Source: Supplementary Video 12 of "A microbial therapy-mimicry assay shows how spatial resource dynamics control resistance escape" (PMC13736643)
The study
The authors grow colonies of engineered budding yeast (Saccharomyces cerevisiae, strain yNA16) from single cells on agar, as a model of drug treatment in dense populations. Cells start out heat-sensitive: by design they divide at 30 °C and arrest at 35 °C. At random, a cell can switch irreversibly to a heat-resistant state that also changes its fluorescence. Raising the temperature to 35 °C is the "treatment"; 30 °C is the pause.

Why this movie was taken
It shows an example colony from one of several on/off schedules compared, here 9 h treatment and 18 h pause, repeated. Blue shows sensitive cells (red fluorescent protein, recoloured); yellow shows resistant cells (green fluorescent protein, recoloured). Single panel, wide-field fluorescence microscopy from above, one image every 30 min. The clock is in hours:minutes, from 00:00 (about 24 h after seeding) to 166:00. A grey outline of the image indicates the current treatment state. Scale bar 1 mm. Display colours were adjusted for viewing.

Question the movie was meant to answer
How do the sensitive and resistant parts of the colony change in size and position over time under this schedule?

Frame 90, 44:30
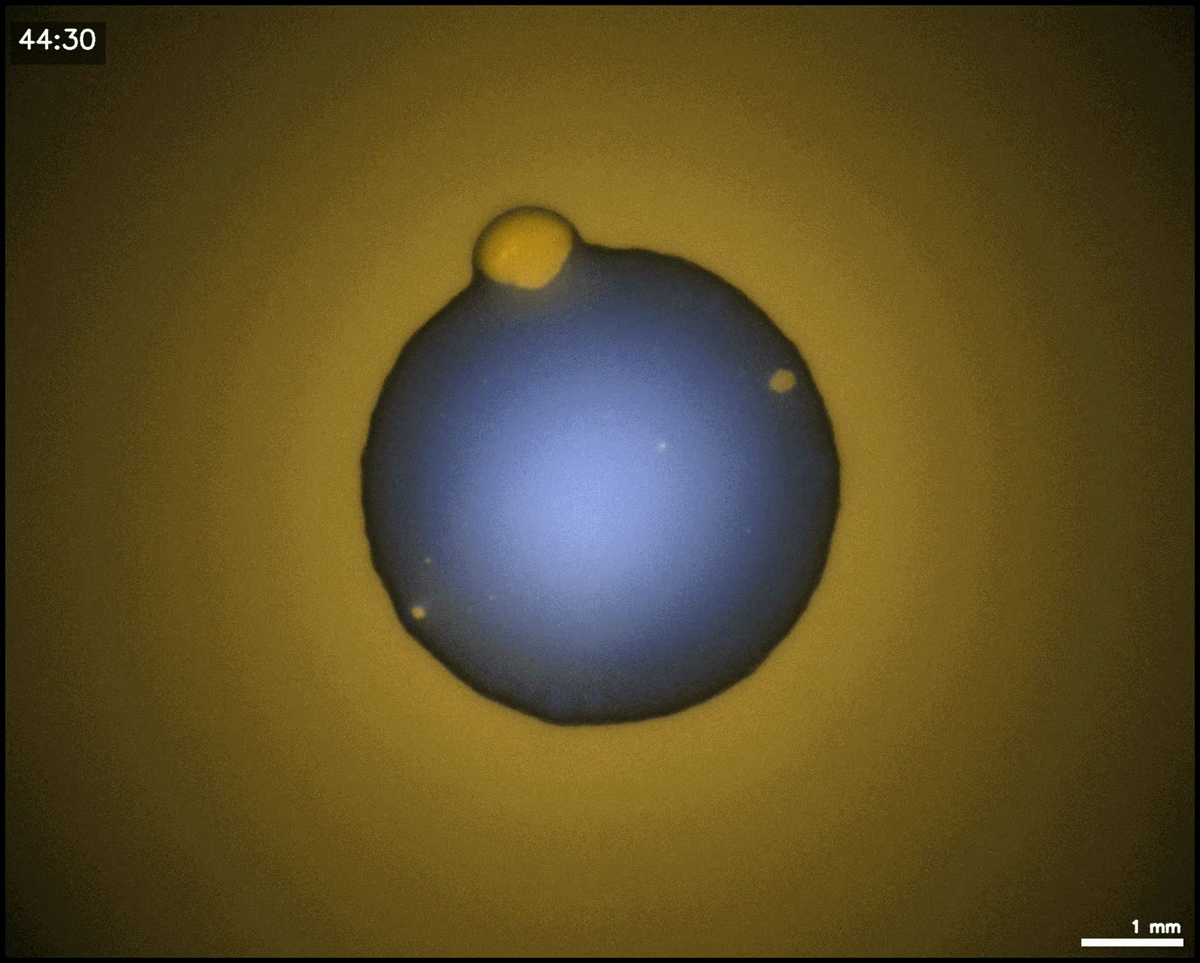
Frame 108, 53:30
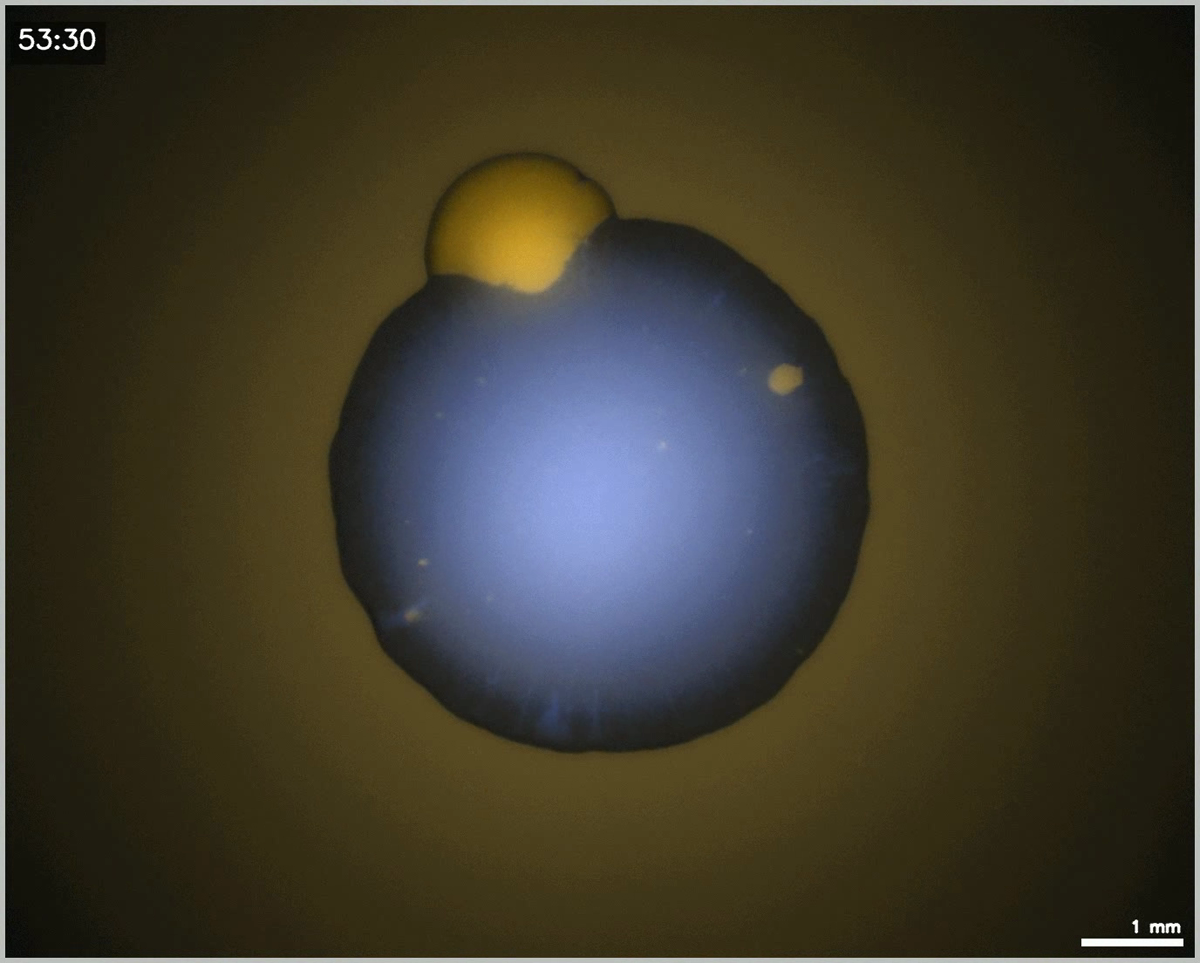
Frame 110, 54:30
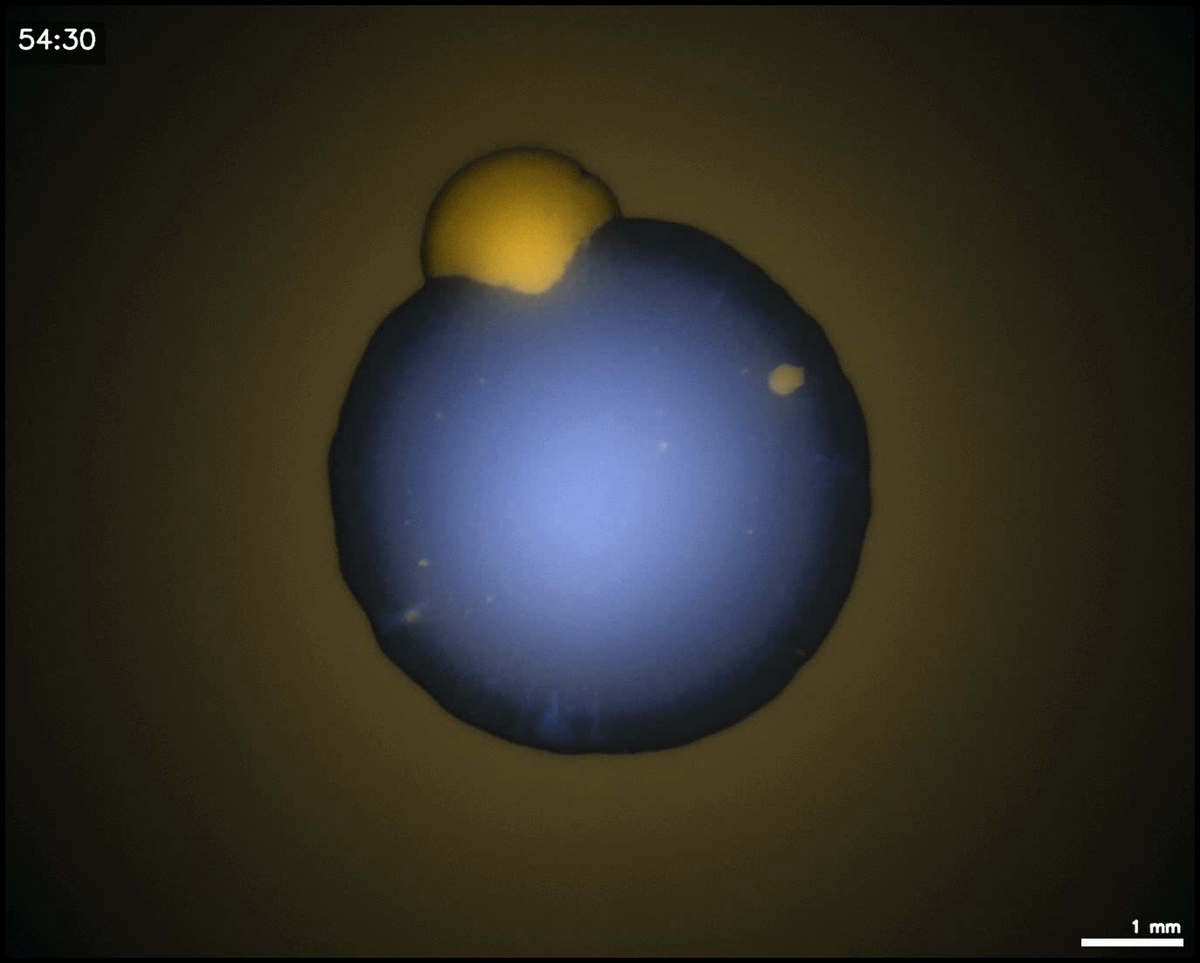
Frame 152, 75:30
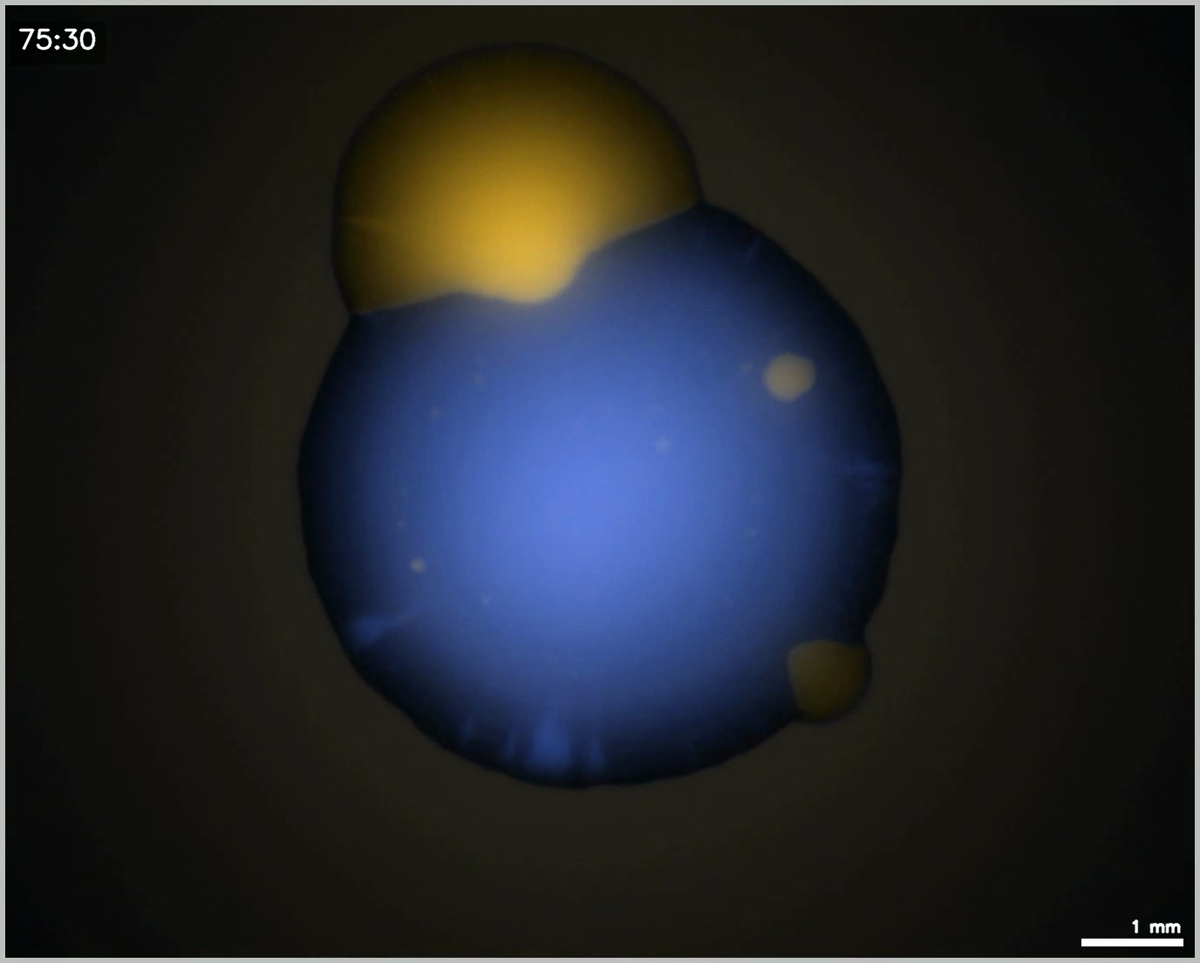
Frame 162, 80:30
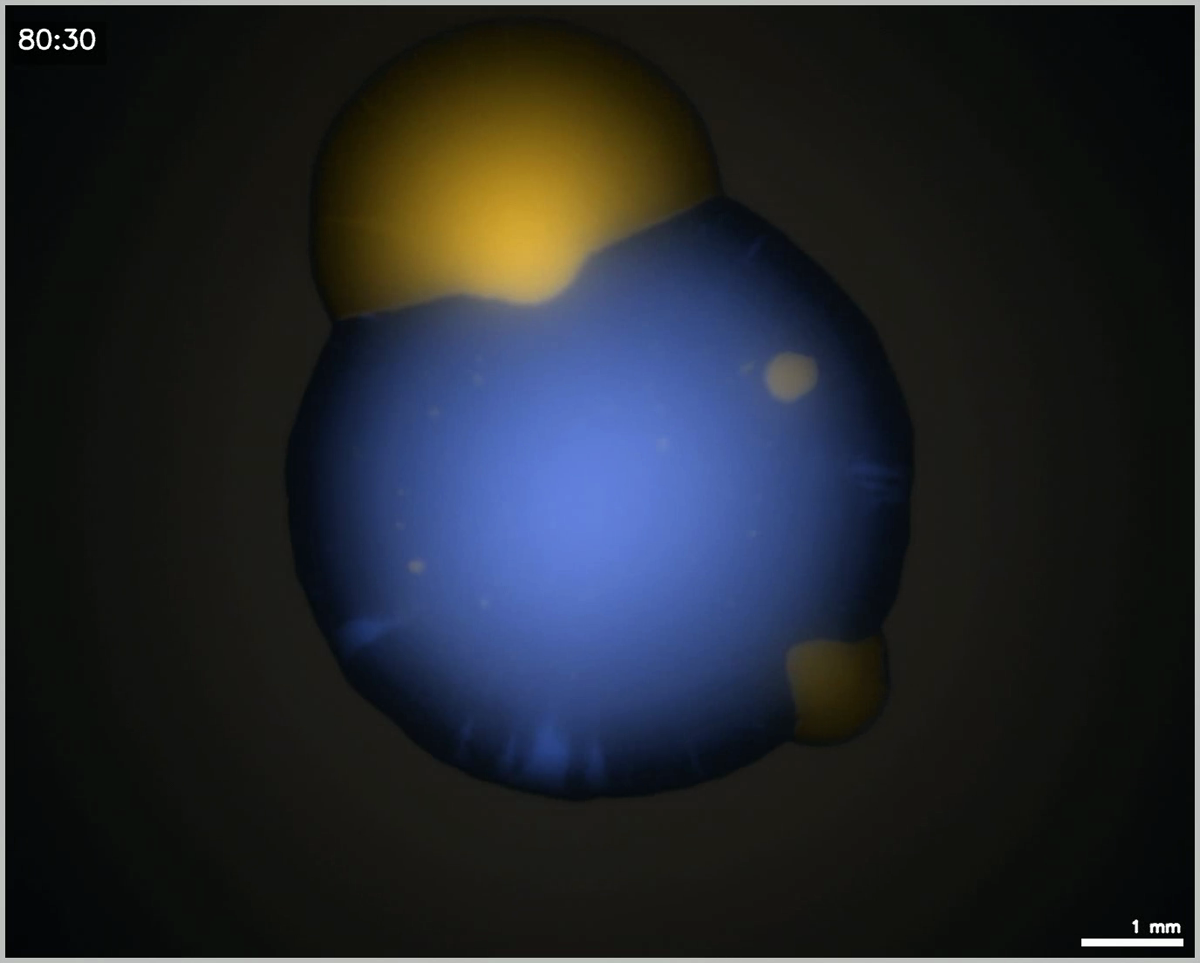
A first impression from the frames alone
The old sensitive interior keeps dilating for more than 100 h behind the front. Approximate contact-sheet positions show the GFP marks drifting steadily outward. From about 42:30 to 166:00 the buried clone and the larger speck on the opposite flank each move roughly 0.2-0.3 mm away from the centre. A speck near the large clone moves outward by about a tenth of its radius, and the central speck hardly moves. The drift is gradual and is far larger than the roughly 1% optical jump at 151:00. Colony competition is usually described as settled at the edge over a frozen interior. Slow dilation would mean that deep cells still divide, swell or spread as a viscous mass. It could also contribute passively to the apparent growth of the buried clone and to edge creep during stalls. Changing focus or refraction through a thickening dome is the main alternative.

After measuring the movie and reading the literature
Old colony interior seems to spread slowly outward
In one heat-pulsed yeast colony, all 21 glowing specks tracked inside the old part drifted away from the centre at about 0.1 % per hour, which looks like slow spreading of the interior, although a small optical share could not be ruled out.

First, the limits. The main movie has no usable fixed agar mark, colony height was not recorded, and a view from above gives no depth. Optics are therefore not formally excluded, and the cause of the motion is untested.

A yeast colony on agar is usually pictured as a growing rim around a frozen interior. The first reader suspected that this interior keeps dilating. Tracking confirms the movement in this colony. Between frames 110 and 301, 21 of 21 specks moved away from the founding centre, and the pattern scaled up by 9.6 ± 0.4 %; over frames 86-330 it was 13.3 % with 19 of 19 outward. The strain is nearly equal in both directions. The buried clone shifts 0.29 mm and the large speck opposite 0.34 mm. The average rate is about 0.1 % per hour.

Four other colonies, one per condition, also show net outward drift, all slower: 57 of 58 and 39 of 40 specks outward with 4 h and 6.5 h heat pulses, but only 48 of 65 under continuous heat and 11 of 14 untreated. The untreated rate, about 0.03 %/h, is close to what optics could give, and the tracker recovered about 77 % of a synthetic zoom there.

Several measurements count against a simple story. The image jumps by -0.54 % at 151:00 here and by -1.09 % in the 6.5 h movie. The drift steps up on heating and stalls after cooling, probably thermal or optical. Strain does not rise toward the young front or follow front speed. Still, these optical effects are far smaller than 13 %, and specks beside the resistant clones move less than those on the free flank, unlike a plain zoom. In the continuous-heat movie, 11 of 12 sideways background shifts were at most 0.4 px, but in an earlier window than the speck measurement and with modest correlation. I put real spreading as the main cause at 0.7.

Residual growth, swelling and viscous flow all fit. Passive stretch is trivial for the buried clone overall, but its late growth is 0.31 %/h over a 0.11 %/h background, so about a third may be passive in this one clone.

I found no report of the drift in the paper's text or the supplementary pages looked at; main and Extended Data figures were not available. Interior growth behind a front is known, chiefly as vertical growth in bacteria, while a yeast growth-layer model sets it to zero. What is left is a modest lateral number for one yeast colony.

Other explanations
1. Optics (focus, perspective, refraction through a thickening dome) as the main cause in the main movie: 0.2. For: real jumps; reversible heat-linked step; left background patches in MOESM5 shifted up to 2.5 px, though at correlation at most 0.25. Against: size; jumps of opposite sign; uneven flanks. It could explain much of the weak untreated value.
2. Pushing or dragging by resistant clones as the main cause: 0.1. Against: specks nearest them move outward least, and the field is near-isotropic and roughly centred on the founder. It may dominate in MOESM5.
3. Swelling or viscous spreading without division: not separable from growth here; about 0.3 given real motion.
4. Heat speeding the spread: the first 4.5 h are fastest and the bin after cooling is near zero; more likely reversible thermal or optical, untested.
5. Tracker noise: excluded for main by coherence and fit errors; not negligible in the untreated movie.

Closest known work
Nearest opened: PMC12106844 (keyword passages). E. coli colonies: interior cells continue growing vertically and slow with nutrient limitation; it credits Wimpenny 1979 with interior as well as edge growth. Same: the interior keeps growing behind the front. Different: bacteria, vertical, modelled plus height data.
PMC10089160 (opened, passages): budding yeast; in its growth-layer model cells beyond the layer stop growing. Same organism and lineage marking; no slow interior dilation reported in the passages read.
PMC9789051 (opened, passages): yeast assay with fluorescence-coupled mutations; "inflation" is sector widening at the rim, and interior proliferation stops in its tumour model.
PMC4263361, PMC4052359: search results only, not opened.
Left as new: a lateral strain number (about 0.1 %/h over 100 h) for the interior of one heat-pulsed yeast colony. Six title-and-abstract searches found no such measurement, which is not proof of absence.

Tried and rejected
Heat-driven dilation: a reversible step is more likely. Coupling to front speed: the front is slowest 13.5-18 h after heat onset (0.65-1.0 px/h) while dilation there is 0.18 %/h. Strain concentrated near the front: not seen. Streak registration in the continuous-heat movie failed (correlation at most 0.25) and was dropped, so interior and background were never compared in the same window. Automatic rim radius failed in early frames. One run returned nothing and was redone. Passive stretch as the explanation of the buried clone's growth: rejected overall (13 % against 4.5-fold), but about a third of its late rate (one clone).

